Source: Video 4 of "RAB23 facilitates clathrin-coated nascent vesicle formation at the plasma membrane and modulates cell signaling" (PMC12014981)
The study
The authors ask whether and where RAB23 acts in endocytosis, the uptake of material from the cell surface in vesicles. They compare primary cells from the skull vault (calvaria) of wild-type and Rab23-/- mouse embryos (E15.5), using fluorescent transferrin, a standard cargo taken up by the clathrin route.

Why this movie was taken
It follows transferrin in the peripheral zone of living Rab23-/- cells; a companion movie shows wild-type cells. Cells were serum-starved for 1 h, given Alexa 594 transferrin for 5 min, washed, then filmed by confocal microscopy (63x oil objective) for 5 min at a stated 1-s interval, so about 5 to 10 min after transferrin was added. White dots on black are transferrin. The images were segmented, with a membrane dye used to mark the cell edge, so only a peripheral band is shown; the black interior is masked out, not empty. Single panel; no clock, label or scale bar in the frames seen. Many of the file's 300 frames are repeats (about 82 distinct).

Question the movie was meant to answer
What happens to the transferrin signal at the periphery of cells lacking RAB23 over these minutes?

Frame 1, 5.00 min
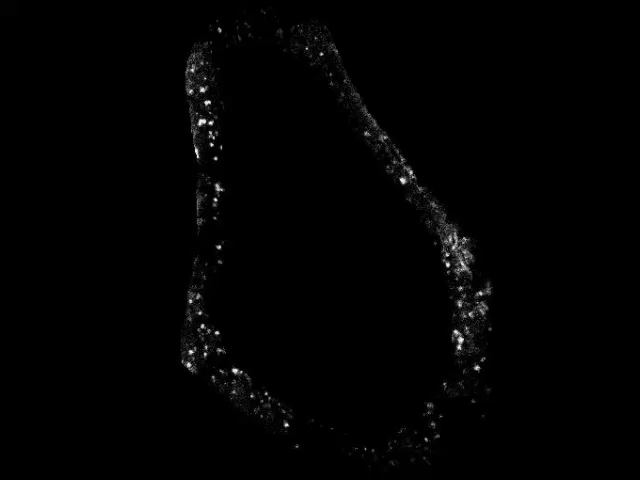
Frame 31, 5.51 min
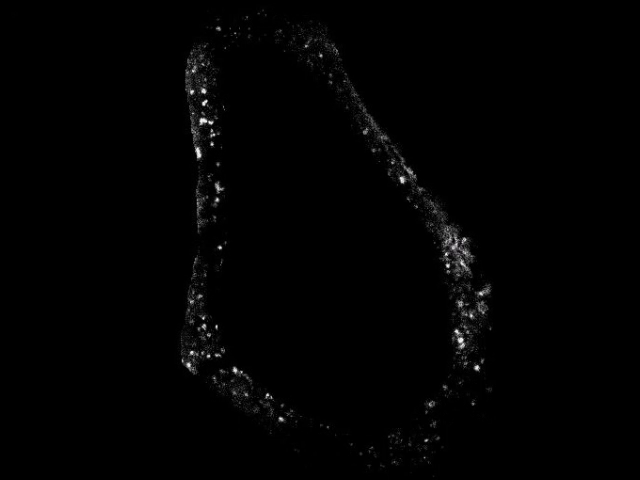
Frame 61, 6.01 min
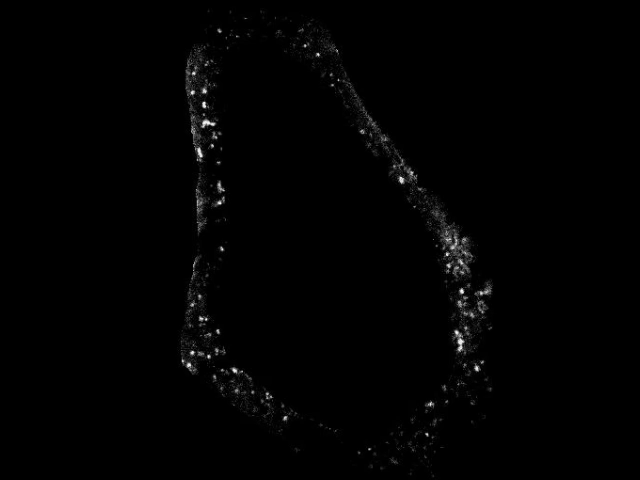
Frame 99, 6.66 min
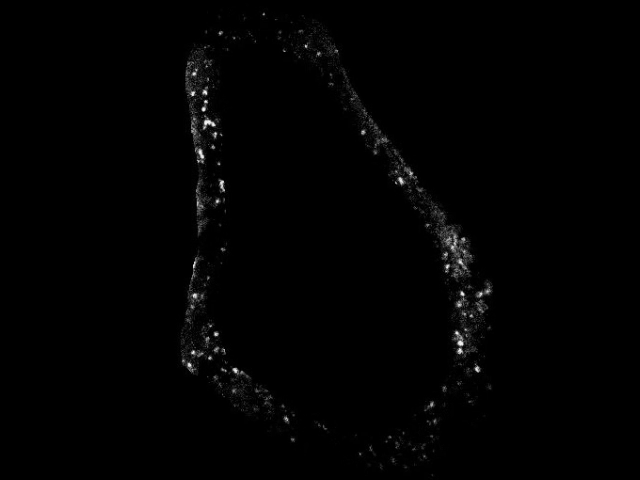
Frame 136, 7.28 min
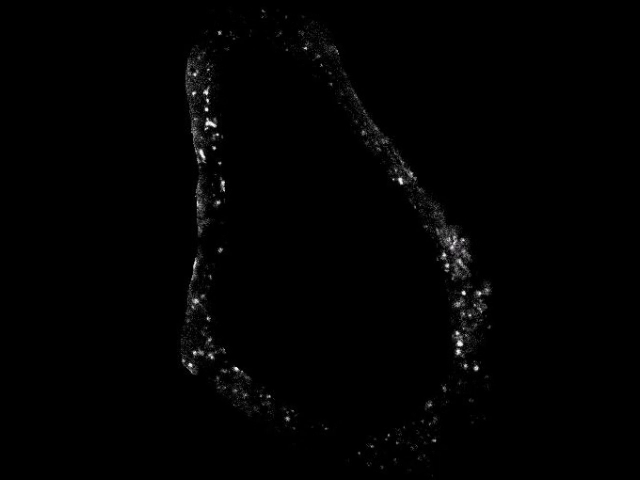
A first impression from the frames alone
Loaded endosomes stay in place as well as staying bright, so the starting pattern survives five minutes without RAB23. Seen: the branched, rod-like and paired compartments and the row below the dense patch can be matched from early frames to 10.00 min, and directed runs are rare. The notes measured about 16% loss here against about 54% in the wild-type companion, with a more persistent local pattern in the mutant. Established: early endosomes in other cells alternate pauses with microtubule runs. Inference: without RAB23, endosomes may fail to engage or activate motors, or may stay tethered in the cortex, so retention could be a motility defect and not only slow maturation or recycling. This is one cell per genotype.

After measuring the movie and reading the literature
Transferrin spots barely move in one RAB23-less cell
In one filmed mouse cell edge lacking RAB23, transferrin spots creep about three times less than in its one normal companion cell, but in the second pair the mutant cell starts out moving as much as the normal one and slows only during filming, so no motor defect is shown.

What cannot be tested comes first. The film has no marker for surface or endosome, and injected spots moving 10 px per frame or faster were never recovered. A published study of early-endosome runs used 28 frames per second. So the identity of the objects, the rarity of directed runs, and any motor cause remain untested.

What is seen: in one mutant cell, transferrin objects creep less than in its one wild-type companion. A quarter of the film later the pattern correlates 0.62 with itself, against 0.08. Median displacement in about 37 s is 1.2 px against 3.8, or 1.1 against 2.8 after removing local flow. Brightness, edge distance and sampling do not explain it.

'The starting pattern survives' is too strong. Fixed-position correlation ends near 0.15, and 22% of first-frame spots have a last-frame partner within 3 px, with 11% expected by chance. Local arrangement survives with slow drift (0.54 with block shift, control 0.09), and 54 of 216 first-frame tracks last the film, against 12 of 164. Survival to 20 frames is equal in both cells, and new tracks are no rarer in the mutant. Persistence is best on the straight flank and the row below the patch, as the first reader said, and weak elsewhere.

The other pair speaks against a simple genotype effect. The second mutant cell starts as mobile as wild type (7.1 vs 7.4 px) and only later is quieter (4.0 vs 6.4). Its membrane-dye spots slow in step, and its whole-field transferrin loss exceeds wild type. Whole-film stillness thus holds in 1 of 2 mutant cells and 0 of 2 wild-type cells.

Slow objects need not be motor-less endosomes. Higher AP-2 overlap at 10 minutes and low acid-resistant transferrin at 5 minutes suit stalled surface patches, and long-lived clathrin plaques are laterally still in other cells. Against this, AP-2 overlap is lower in mutants at 5 minutes, and stripped 10-minute mutants still show rim staining. I lean to surface patches plus cell state, without proof.

The paper already reports longer persistence, 'more dynamic' wild-type transferrin, and retained intensity, but no displacement in the passages read. Motor and myosin perturbations that still endosomes are known, and a RAB23-Kif17 link is known at cilia. What is left as new is a displacement difference in one cell pair and quieter endings in two mutant films. Tracking the authors' 10-12 unmasked cells per group, with an AP-2/EEA1 marker, would decide.

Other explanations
1. State of single cells (shape, focal plane, temperature, light damage), about 33%. For: 1 of 2 mutant cells starts at WT mobility; all four films quieten to some degree; in Video 2 the membrane-dye spots slow in parallel with transferrin (0.37 to 0.77), so slowing is not cargo specific; dye falls to 15-18% of start, so exposure or dye loss is heavy. Against: both mutant films end quieter than both WT films; dye and transferrin overlap (r about 0.5-0.6), so the dye is not independent.

2. Endosomes fail to engage or activate motors (first reader's idea), about 10%. For: small displacement after local-flow removal; dynein loss raises the share of stationary early endosomes (PMC3167862); RAB23 complexes with Kif17 in ciliary traffic (PMC4519144). Against: runs unresolved; no motor, microtubule or endosome marker; second mutant starts at WT mobility.

3. Cortical actin or myosin tethering, about 7%. For: myosin-Vb can hold peripheral transferrin endosomes (PMC2533098). Against: no link to RAB23 tested.

4. Pure processing artefact (repeats, drift, frame-rate mismatch), about 5%. Against: repeats removed, mutant global drift about 2 px, gap kept at equal frames, equal time and with the flipped control.

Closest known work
Nearest: the source, PMC12014981 (opened) - same cells, longer peripheral persistence and WT 'more dynamic', measured as intensity. What is left as new: a displacement measurement in one cell pair, plus higher end-of-film stillness in 2 of 2 mutant films.

- PMC3167862 (opened): dynein/dynactin loss increases stationary Rab5 endosomes; 28 frames/s; many control endosomes also barely move. Nearest known endosome-stillness phenotype, by motor perturbation rather than RAB23.
- PMC2533098 (opened): myosin-Vb tethers peripheral transferrin endosomes and gives less-motile ones; tested by perturbation, different molecule.
- PMC2731173 (opened): long-lived, laterally stationary clathrin plaques; no RAB23.
- PMC4519144 (opened, abstract): Rab23-Kif17 complex; cilium only.
- PMC4547097, PMC6163544, PMC2724476 (search abstracts only, not opened): Rab23/KIF17 receptor delivery to cilia; kinesin-2 and RAB5 endosome runs; alsin-knockout endosome motility.

Seven searches returned no report of endosome motility after RAB23 loss.

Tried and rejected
- Repeats or frame-rate mismatch as the cause: repeats removed and films resampled; gap stays.
- Drift as sole cause: block shift and local-flow removal shrink but do not abolish the gap.
- Brightness or edge position: binned comparison keeps the gap.
- Inward transport in WT: not seen (53% of displacements inward; 68% in the mutant, on a masked band).
- Brightness retention as a general mutant feature: whole-field transferrin falls to 0.48 in mutant Video 2 and 0.60 in WT Video 1, although rough edge regions give 0.64 vs 0.39.
- Track survival per frame as support: equal at 20 frames.
- Run counting: abandoned, fast injected runs were not recovered.

